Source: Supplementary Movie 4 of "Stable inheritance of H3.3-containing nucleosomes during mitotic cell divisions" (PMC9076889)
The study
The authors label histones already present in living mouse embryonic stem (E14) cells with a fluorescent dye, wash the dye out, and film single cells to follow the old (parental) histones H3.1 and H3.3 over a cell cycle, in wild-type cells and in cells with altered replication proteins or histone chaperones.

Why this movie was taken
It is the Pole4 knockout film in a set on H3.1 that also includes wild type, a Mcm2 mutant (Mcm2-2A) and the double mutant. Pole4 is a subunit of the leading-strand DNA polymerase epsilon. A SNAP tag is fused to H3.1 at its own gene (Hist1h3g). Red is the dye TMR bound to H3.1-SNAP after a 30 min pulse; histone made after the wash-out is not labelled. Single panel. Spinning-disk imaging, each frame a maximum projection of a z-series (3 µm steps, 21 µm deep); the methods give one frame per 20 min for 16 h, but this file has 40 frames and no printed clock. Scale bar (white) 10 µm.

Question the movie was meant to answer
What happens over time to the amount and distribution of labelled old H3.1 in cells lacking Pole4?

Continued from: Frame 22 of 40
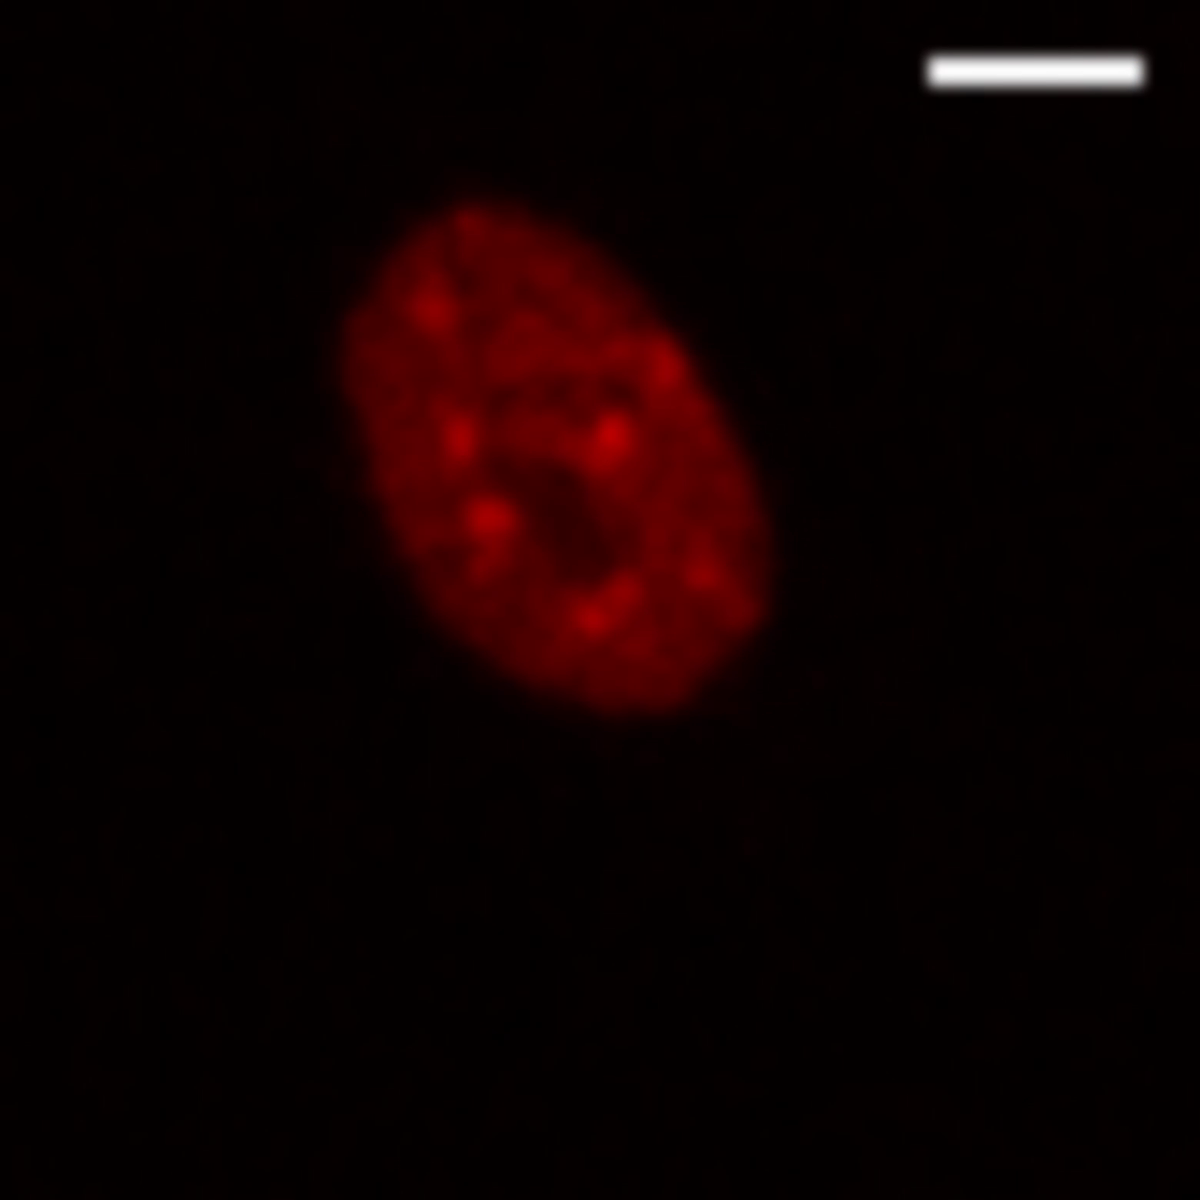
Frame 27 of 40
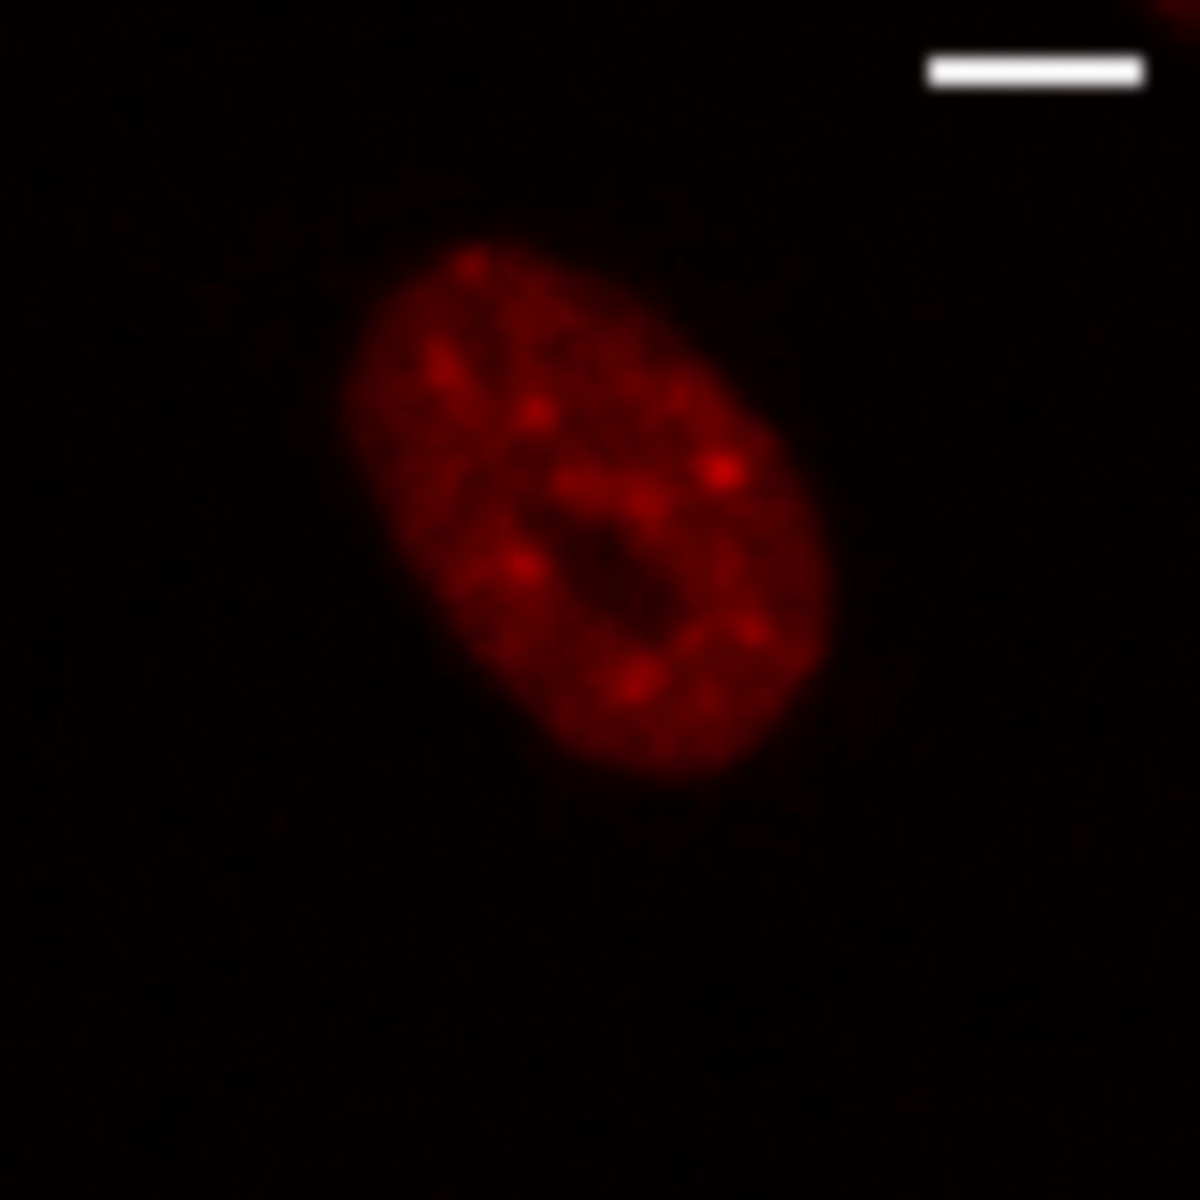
The cell remains in interphase and holds its old H3.1 in chromatin, with no condensation toward mitosis. The nucleolus-like space narrows sharply in frame 23 but reopens by frame 24, with recognisable foci around it. So brief a change is better explained by tilting or by chromatin passing over the space in projection than by nucleolar disassembly, and it weakens nucleolar growth as a reason for the earlier widening.

A very bright spot lies over the H3.1 band beside this space in frames 25–26. By frame 27 the band remains, but the brightest spot is near the opposite nuclear edge, as expected if a mobile body crosses the nucleus. In frame 25 a dimmer knob also protrudes at a notch in that edge, which fits a second body or a brief bud. The outline is smooth again by frame 26, so the deformation is reversible.

The nucleus lengthens from about 25 to 28 µm and its area rises by about 12%, while average signal falls by about 9%. Summed signal is unchanged, so the old H3.1 is again spread more thinly and not lost. Growth of the nucleus through interphase would do this, as would flattening, and the film cannot separate them.

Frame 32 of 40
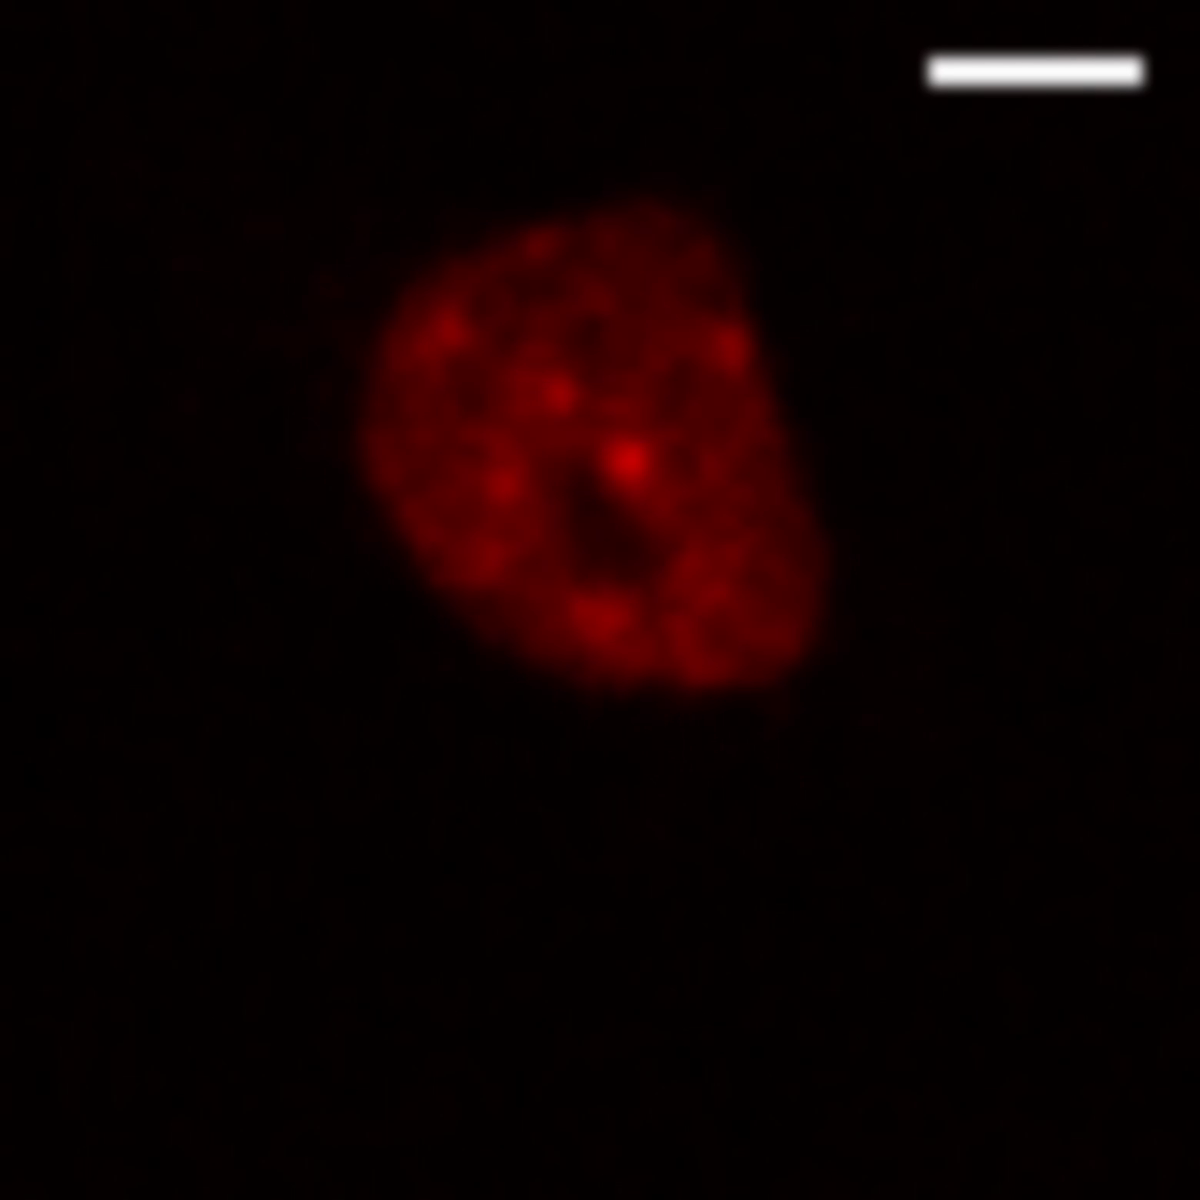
The cell is still in interphase and keeps its old H3.1 in chromatin, with little change in average nuclear signal and no chromosome condensation. If frames are 20 min apart, it has now been in interphase for more than 10 h. Cycling mouse ES cells spend much of their cycle in S phase, so this span probably includes some replication, yet no abrupt H3.1 loss appears. Replication is unlabelled, however, and a slowed or arrested cell is possible.

The chromocenter-like foci around the nucleolus stay recognisable while a mobile bright spot passes among them. It overlaps a resident focus near one edge in frame 28, and a bright spot lies at the opposite edge in frame 29, perhaps a second body. A spot then moves stepwise to the nucleolus border over frames 30–32, probably above or below the nucleus.

By frame 32 one side of the nucleus has flattened and its end has become angular. No bright mobile spot lies there, so cytoskeletal tension or cell contact may cause this deformation.

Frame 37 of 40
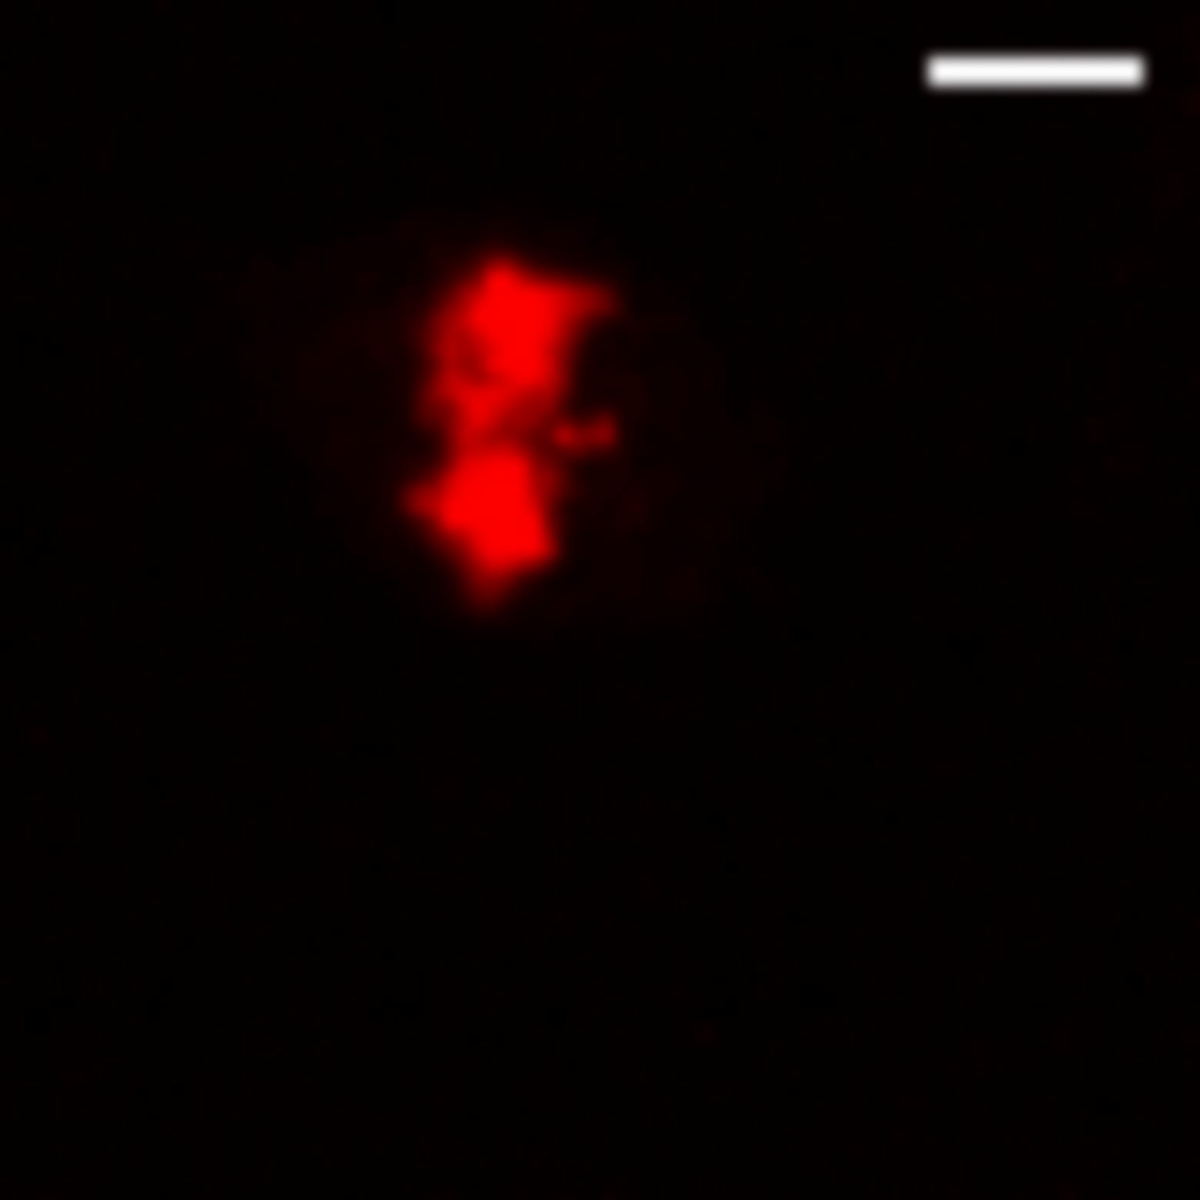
The cell has entered mitosis, carrying its old H3.1 on condensed chromosomes. Through frame 36 it remains in interphase, or at most early prophase, with a rounder nucleus, a less distinct nucleolus-like space and summed H3.1 signal only about 4% lower than at frame 32. By frame 37 the nucleus is gone and H3.1 marks a ragged bar about 16 µm long, surrounded by a faint haze that probably outlines the mitotic cell. This is most likely late prometaphase or early metaphase. The two dense masses are still joined by a thinner middle, fitting a tilted chromosome ring or plate better than anaphase, and the haze is longest across the bar, as expected of a cell about to divide across a side-on plate.

The steep brightening cannot be new histone, which is dark; chromosome compaction concentrates the old label. The plate is partly saturated, so total H3.1 cannot be judged here, but substantial label has lasted to division.

A small labelled piece projects from the middle of the plate and resolves into two spots about 2 µm apart. That fits the pair of mobile bodies seen earlier, though an unaligned chromosome remains possible. Mitotic entry argues against the lasting arrest considered at frame 32 and implies that the preceding interphase probably included replication.

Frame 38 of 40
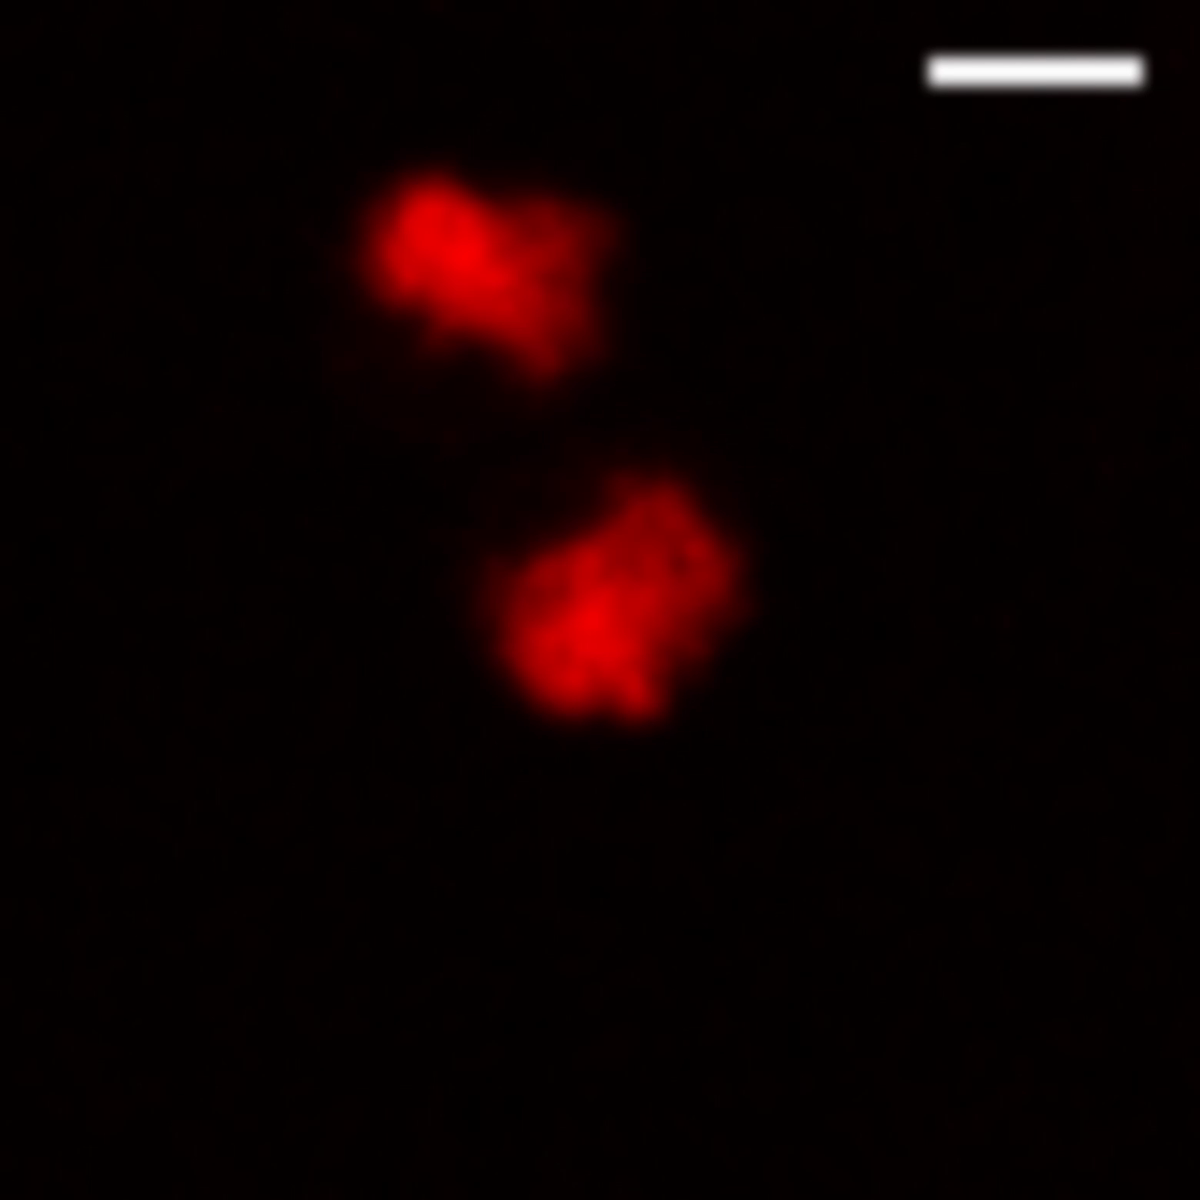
The cell has separated its chromosomes and shared its old H3.1 between two daughters. Two masses, each about 11 µm across and centred about 16 µm apart, fit telophase or very early G1; cytokinesis cannot be confirmed without a membrane marker. Both masses are dimmer and less compact than the mitotic chromosomes, as expected once the label is split and chromatin is decondensing. Their summed signals divide about 46:54, and together they come to roughly 95% of the mother's last interphase value, within the error of a projected signal. Division therefore halves the old H3.1 per cell without evident loss, but this says nothing about leading- or lagging-strand inheritance.

The daughters lie within about 30 degrees of the long axis of the earlier bar, whereas a side-on metaphase plate would split across it. The cell outline at frame 37 was longest across the bar, so metaphase remains the better reading there, and the spindle or the daughters probably turned in the interval. Early anaphase is less likely but not excluded.

No chromatin bridge is visible, and the small piece is no longer distinct. It may have joined or overlain a daughter mass, so its identity remains unresolved.

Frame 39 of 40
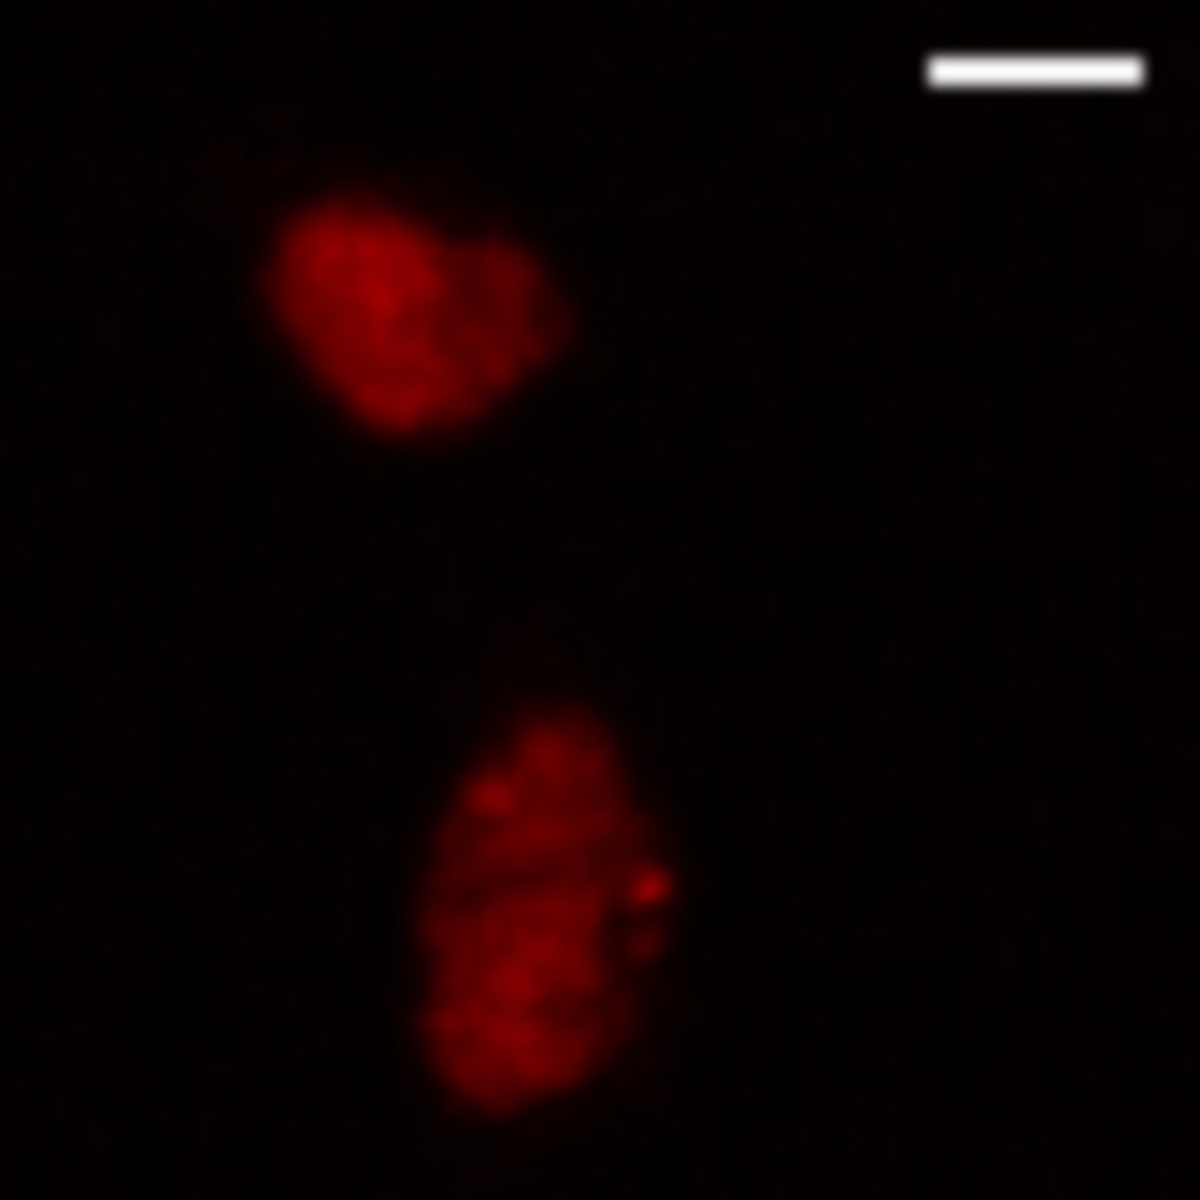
The daughters are now in early G1, decondensing their chromatin and rebuilding interphase nuclei around the old H3.1. The compact masses have become smoother nuclei, about 14 and 19 µm long, and the distance between their centres has grown from about 16 to 28 µm. Probably the daughters are re-spreading and crawling apart, with no labelled bridge holding them.

Both nuclei dim as they expand. The larger nucleus now covers about 1.5–1.75 times its former area while its summed signal hardly changes, so decondensation and flattening explain most of its dimming without loss of histone. The smaller nucleus is slightly brighter, as expected if it has spread less. The two shares of H3.1 remain about 46:54, so they are broadly similar.

In the larger nucleus, a dark cleft may be a fold or a reforming nucleolus. A bright spot and a fainter one sit at a histone-poor gap by its edge, resembling the earlier mobile bodies. They may have been inherited by this daughter, but reforming chromocenters or new micronuclei remain possible.

